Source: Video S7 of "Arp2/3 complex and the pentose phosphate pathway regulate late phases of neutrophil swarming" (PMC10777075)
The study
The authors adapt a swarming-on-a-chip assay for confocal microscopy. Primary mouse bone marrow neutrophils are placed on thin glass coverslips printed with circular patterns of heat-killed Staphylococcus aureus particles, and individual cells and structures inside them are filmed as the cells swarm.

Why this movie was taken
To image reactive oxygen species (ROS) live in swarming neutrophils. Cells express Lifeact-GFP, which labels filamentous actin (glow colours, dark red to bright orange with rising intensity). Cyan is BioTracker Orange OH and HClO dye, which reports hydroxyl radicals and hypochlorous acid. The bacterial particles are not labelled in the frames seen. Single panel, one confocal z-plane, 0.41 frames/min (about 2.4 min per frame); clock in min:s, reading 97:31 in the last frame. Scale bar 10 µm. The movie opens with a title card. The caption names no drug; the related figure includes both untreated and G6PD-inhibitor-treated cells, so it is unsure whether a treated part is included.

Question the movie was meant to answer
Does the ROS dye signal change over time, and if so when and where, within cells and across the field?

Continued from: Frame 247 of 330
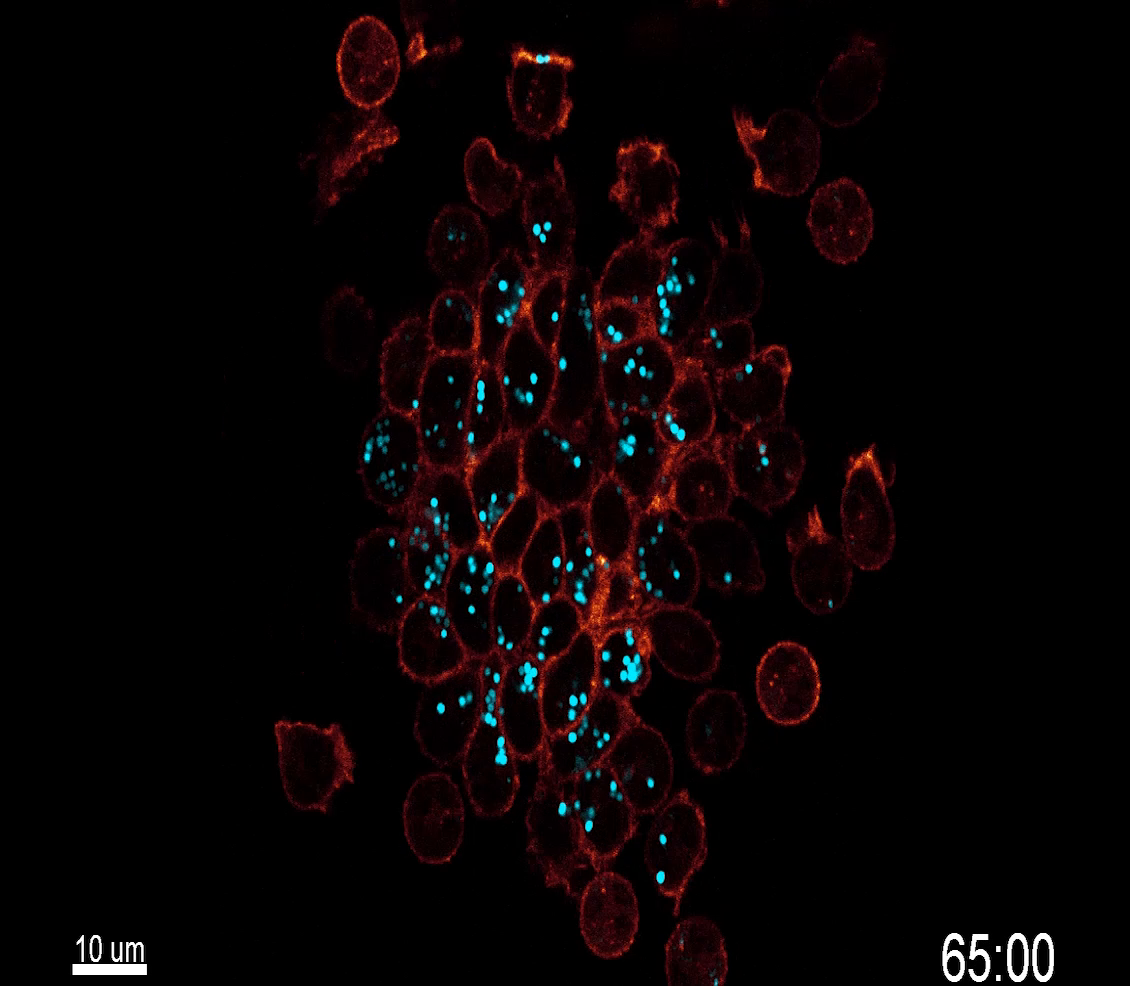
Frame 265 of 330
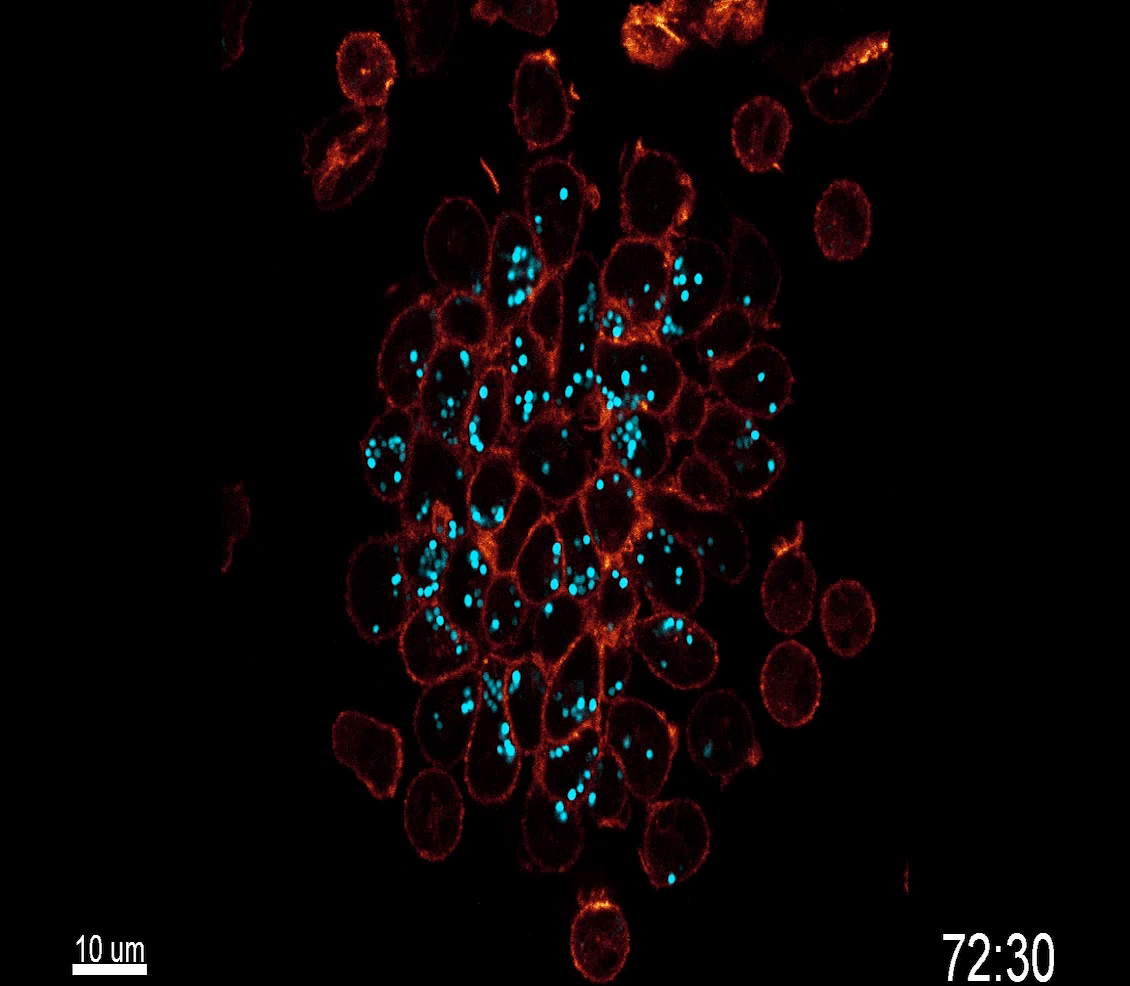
The swarm's stored oxidant takes one more step up, mainly inside cells that were already loaded. Between 65:00 and 67:30 the ROS-dye spots come to cover about a fifth more area, and they hold that level to 72:30 with only a small rise in number and no growth of the swarm. The left-flank cell shows it within one continuous cell: its group of mostly dim spots at 65:00 becomes a dense group of bright ones by 72:30. Phagosomes that go on accumulating oxidised dye would look like this, but so would a slight focal shift, since much of the step falls in a single interval.

A cell on the lower right flank warns how far the plane can mislead. It is nearly dark at 65:00, holds faint spots at 67:30 and 70:00, and has several brighter ones by 72:30, yet a cell of the same shape and place already carried bright spots up to 60:00. It is more likely a loaded cell returning to view than a late responder.

Actin activity does not always lead to oxidant. A small ringed focus at the right edge of the core at 70:00 is gone by 72:30, leaving adjacent cells almost dark, so it may have been a failed cup or a ruffle.

Since the dye probably accumulates irreversibly, its level cannot show how active NADPH oxidase still is.

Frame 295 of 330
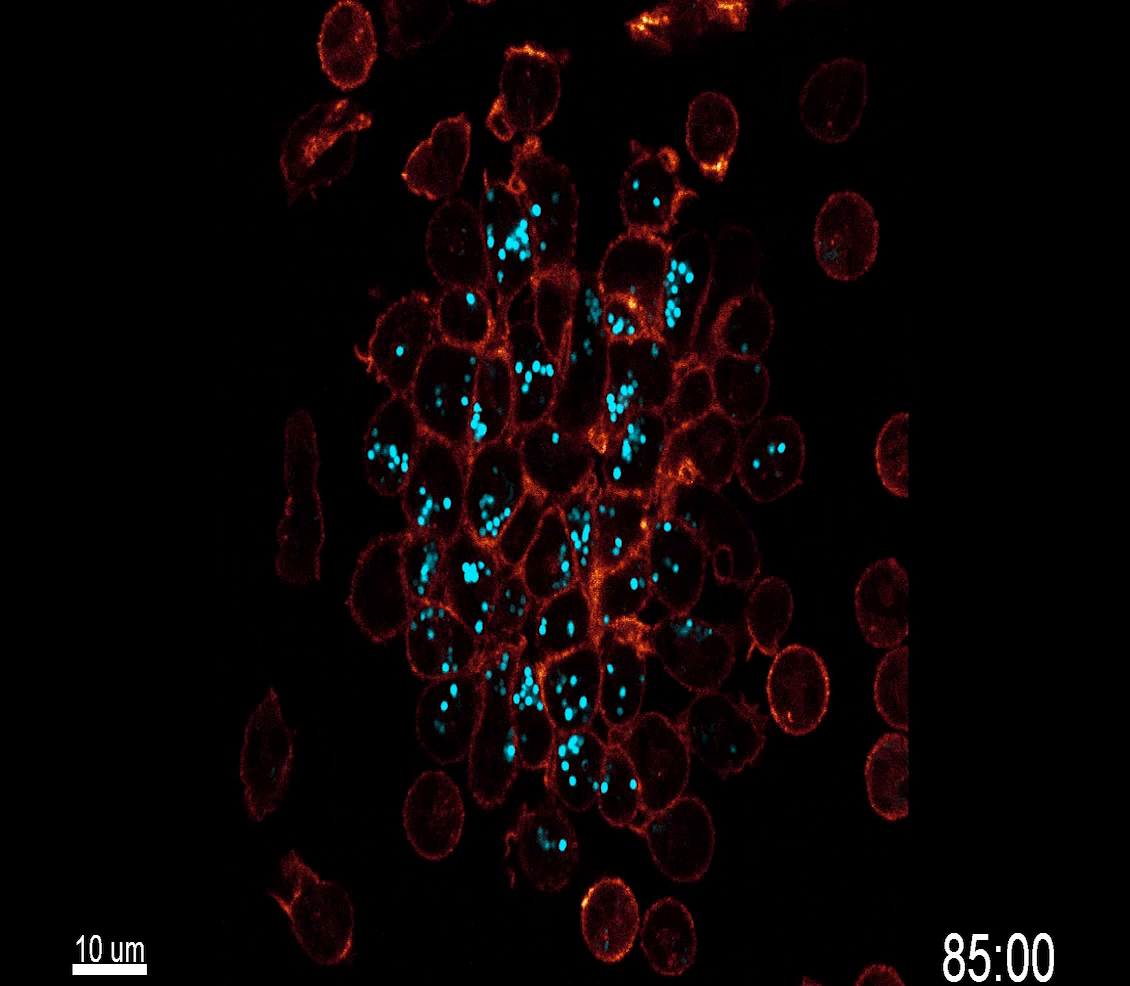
The swarm is on a plateau: neutrophils keep their oxidants in discrete compartments and test surfaces with brief actin bursts, but few new ROS-dye spots last. The long-loaded left-flank cell and the upper-left core cell hold their groups throughout, with dark cytoplasm and intact cortex, so these cells show no sign of lysis or oxidant leakage.

The firmest local gain is in an upper-right core cell, which goes from about five bright spots to a compact row of eight to ten by 75:00 and keeps it. Fainter spots already lay nearby, so compartments gathering into the plane could explain this as well as new uptake.

Two actin streaks, in the upper core and on its right side, peak at 82:30 and disperse by 85:00 without a clear oxidant rise beside them. They may be squeezing contacts rather than cups. The lower right flank cell that regained its spots has faded to dim ones again; since other cells hold theirs, defocus is likelier than loss of oxidant signal.

Outsiders still crawl past, mostly without spots, and the swarm does not enlarge. Attraction or access to particles has probably weakened.

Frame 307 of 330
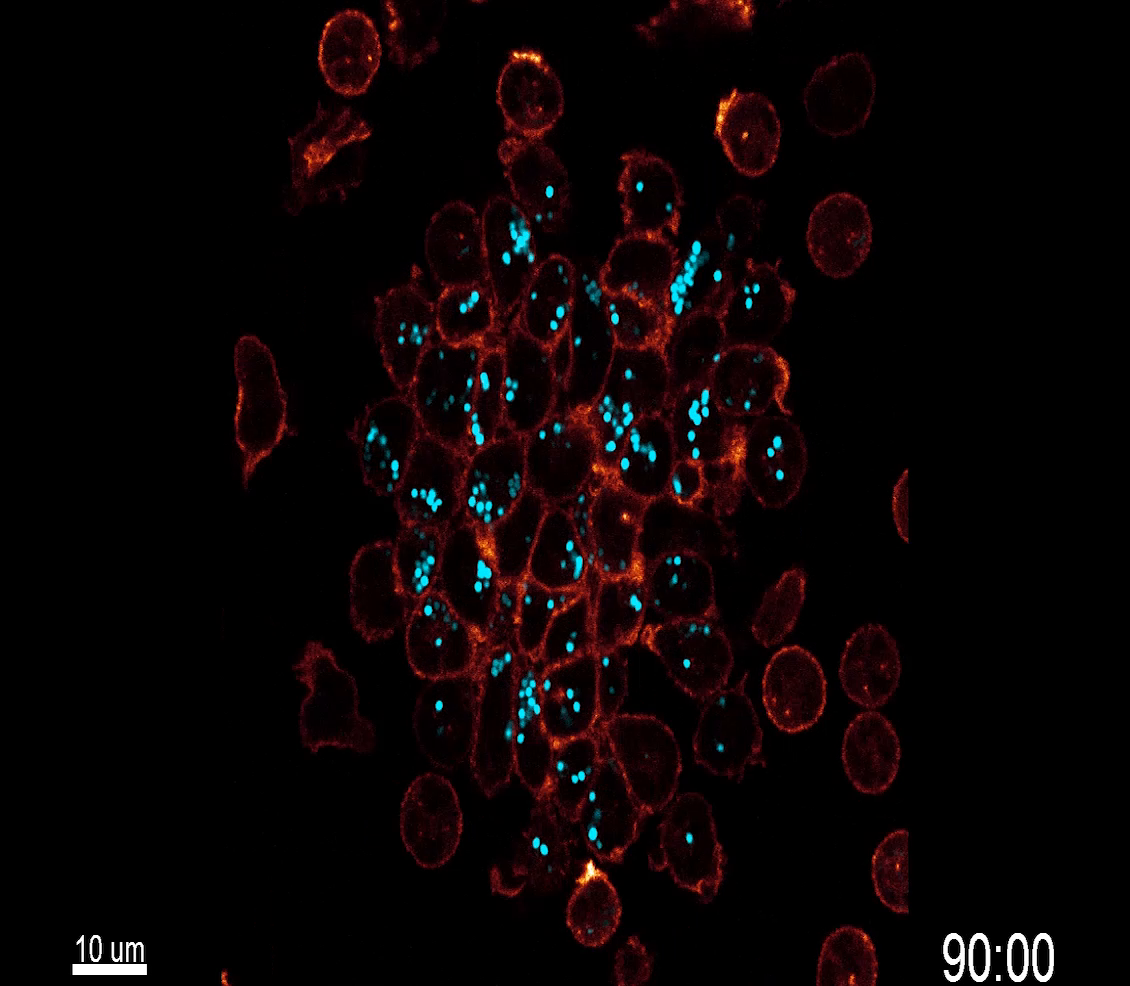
The swarm is still feeding in places, so my view that access to particles had weakened was too broad. On the core's right side, small actin loops among nearly dark cells at 85:00 become an intense meshwork around a small rounded profile by 87:30. By 90:00 the actin has partly dispersed, a cell just above holds about seven bright ROS-dye spots, and a smaller actin-rimmed profile contains another. This fits uptake followed by oxidant build-up, but the neutrophils rearranged enough that an already loaded cell could have slid into the plane.

A left-edge cell is more trackable: it goes from one bright spot to several by 87:30 and keeps them, although some look dimmer. A lower-edge cell shows a cluster at 87:30 but only one by 90:00, probably through focal shift.

Long-loaded cells keep their discrete spots and dark cytoplasm. Below, an outsider points an actin-rich cap at the swarm without gaining bright spots, consistent with protrusion before uptake, if uptake follows.

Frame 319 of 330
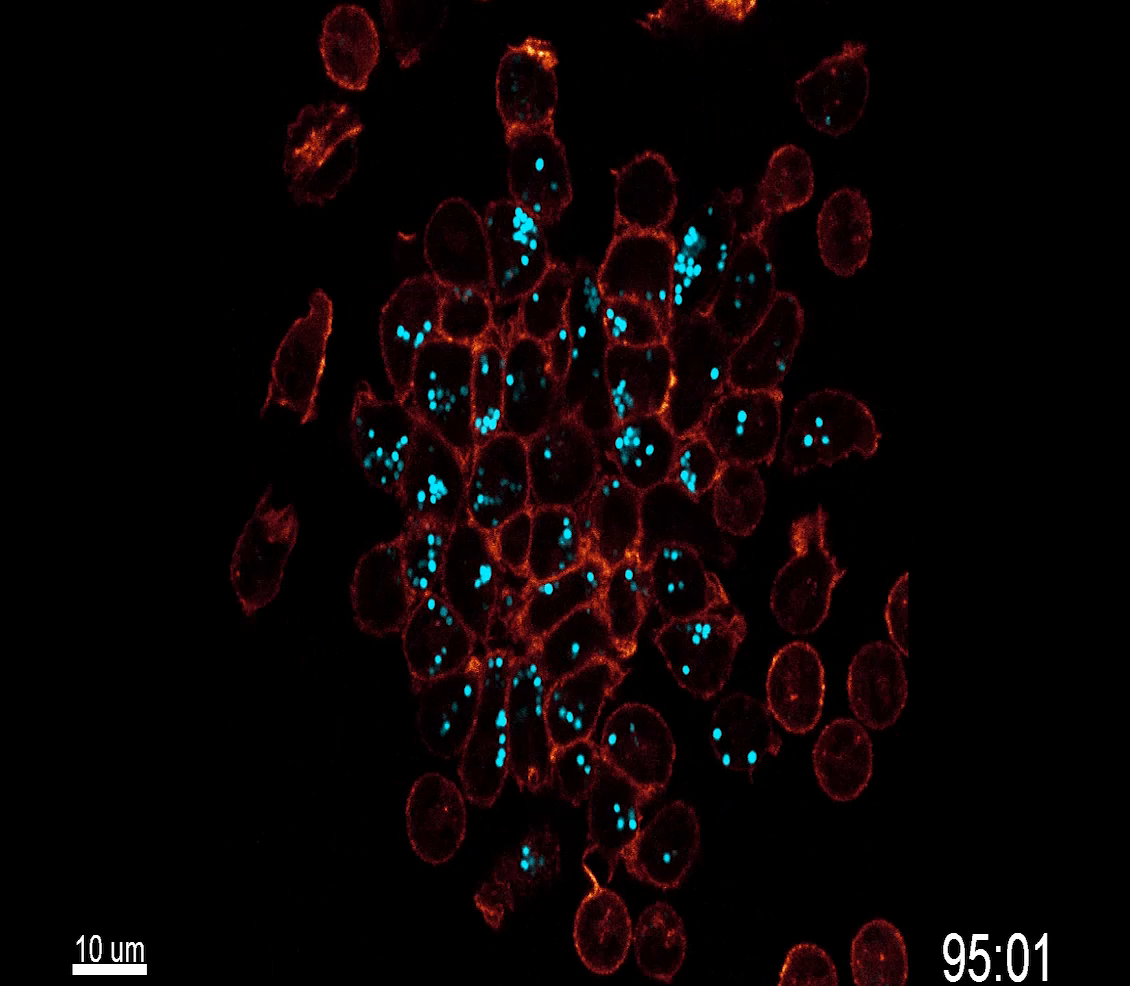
The swarm now appears to be releasing a loaded neutrophil. A right-edge cell with a few bright ROS-dye spots builds a ruffled, actin-rich front facing away from the core at 92:30, and by 95:01 it stands apart with about three spots still inside. It can therefore polarise and crawl while carrying its oxidant compartments, so spots in an isolated cell need not mean it loaded there. Below, two other cells with a few spots each also stand clear of the swarm, one with its ruffled edge turned away, so loaded cells are not simply locked in the crowd.

Beside the gap left at the right edge, uptake probably continues: actin loops intensify at 92:30 and disperse by 95:01, while the small actin-rimmed profile goes from one obvious spot to a cluster. The cell above it, which I cited for its seven spots, now shows only two or three, probably because it slid through the plane.

The outsider below turns its actin cap into a thin tether to the swarm without gaining bright spots. Long-loaded upper core cells keep theirs, so the plateau holds.

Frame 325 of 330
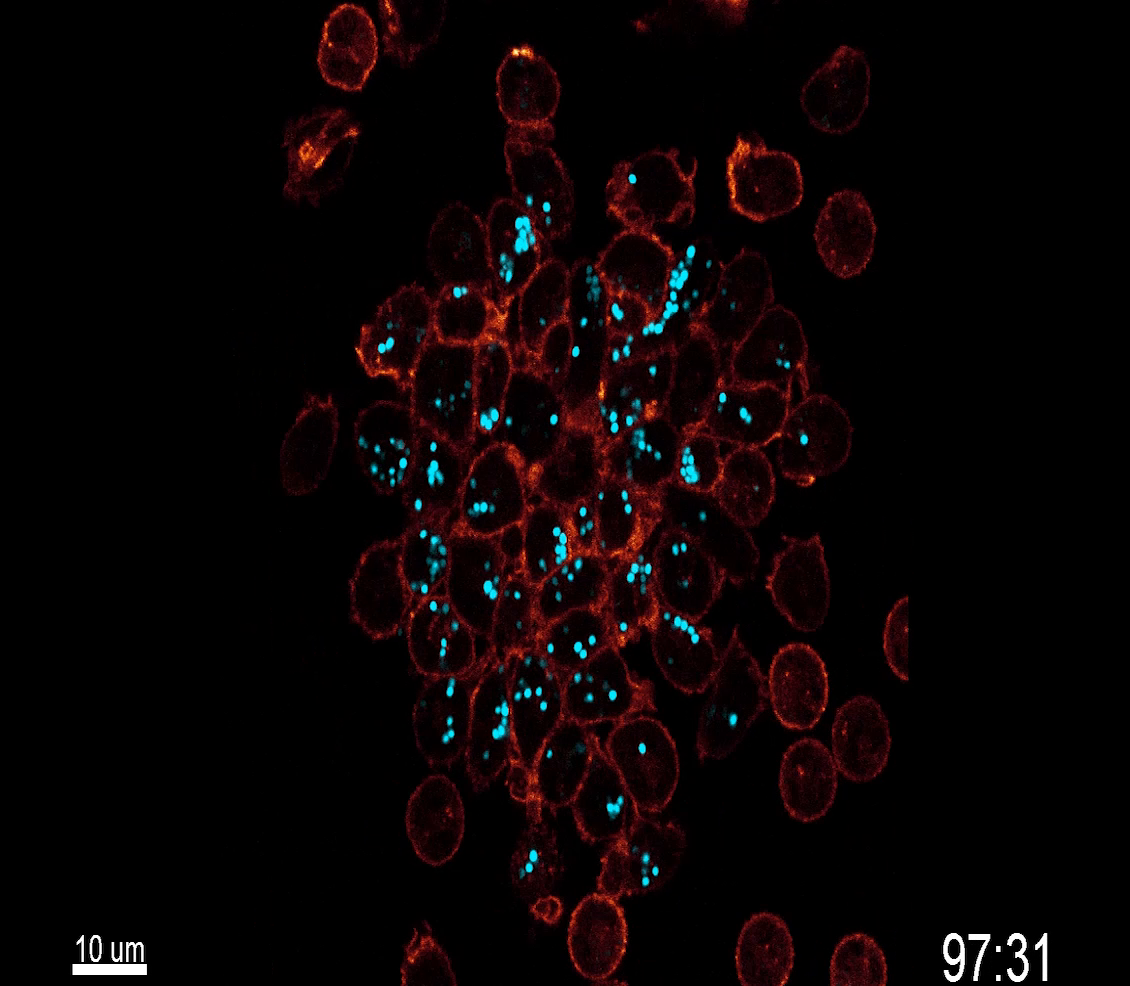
The swarm ends still on its plateau, with oxidants held in discrete compartments and small local gains continuing. The right-edge cell I described as released is touching the core again, with one bright ROS-dye spot in plane, so it made a brief excursion rather than a lasting exit.

In the lower core, an area crossed by actin-rich contacts at 95:01 now holds several more spots, and a lower-edge cell goes from one to about four. Both fit new uptake, though a single interval can't exclude cells or spots shifting into the plane. The small actin-rimmed profile keeps its cluster, which supports its earlier gain. The outsider below has replaced its tether with direct contact, probably by shortening it, but still lacks bright spots.

Long-loaded cells at the left flank and upper core keep their spots and dark cytoplasm. Across the movie, oxidant signal rose late, patchily and inside compartments, lagging packing and often following local actin bursts, rather than firing swarm-wide.

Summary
Neutrophils gather into a swarm, probably drawn by attractants from first responders. Actin drives their crawling and probably engulfment, and NADPH oxidase then supplies oxidants to what are probably phagosomes.

At the start, a loose central group held few ROS-dye spots. By 5:00 arrivals had built actin-rich fronts, and by 7:30 cells were crowded but mostly dark. Several central cells carried bright spots by 12:30, many neighbours did by 17:30, and a second, lower cluster followed by 20:00. Cells bridged the clusters and closed the gap between them by about 30:00.

The swarm's footprint in the plane stopped growing by about 25:00, at roughly 2,900 µm², but oxidant did not: the area of dye spots about doubled between 25:00 and 50:00. Brief actin foci and loops often appeared where spots later multiplied, consistent with particle uptake followed by oxidant build-up. After about 50:00 the signal changed little, apart from one step up at 67:30. Loaded cells kept intact cortices and dark cytoplasm, so oxidants appeared to stay contained without visible lysis, and a few crawled clear of the swarm with their spots still inside.

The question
Yes, the ROS signal changes over time: it rises across the field after packing, but its timing within cells is only partly resolved. It is sparse to 10:00, climbs steeply from 17:30 to about 50:00, steps up by about a fifth at 67:30 and then stays level to 97:31. Spot number levels off by about 42:30 at roughly 130-140; later gains come mostly from spots that grow brighter and larger, as in a left-flank cell followed from 40:00 to 75:00. Spots are about 0.8-1 µm wide, similar to single cocci, and start in the older core. Outsiders stay mostly free of them and some packed cells stay dark, so there is no swarm-wide synchronous burst.

Several limits matter. Cells slip in and out of the single plane, and some apparent late responders had been loaded before. About half the spots reach the display ceiling after 52:30, and the dye is probably cumulative, so the plateau cannot show whether production continues. One bright pair above the swarm was present at 0:00 outside any cell, so not every spot is a phagosomal burst. Particles are unlabelled, and nothing identifies an inhibitor-treated part.

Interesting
1. Actin bursts often precede spots nearby by about 2.5-5 minutes (bridge, 22:30-25:00). This could be the delay from cup closure to detectable oxidant. In neutrophil-like PLB-985 cells, the oxidase subunit NOX2 rises on phagosomes within minutes of closure (PMC7751761). Confidence is low to moderate, because cells shift, some bursts yield no spots and some sites held loaded cells beforehand. Fluorescent particles with fast 3D imaging, plus oxidase inhibition, would test it.

2. Recruitment and oxidant build-up separate: the footprint is fixed by about 25:00 while neutrophils remain nearby and dye keeps rising. Attractant may have declined, the target may be covered, or cells may have become desensitised, as GRK2 does to LTB4 and CXCL2 receptors in mouse swarms (PMC9038224). The stall in the plane is clear, its cause a guess, and cells could still pile up above it. An LTB4 reporter, fresh cells added late, or GRK2-deficient cells could separate these.

3. Diffuse dye, seen in several cells at 22:30, is scarce by 72:30 while compartments brighten. Dye may be trapped or consumed in compartments, or basal cytoplasmic oxidants may fall. Confidence is low, since bleaching of the faint pool could contribute. Unstimulated controls, varied illumination and a reversible cytosolic peroxide sensor would help.

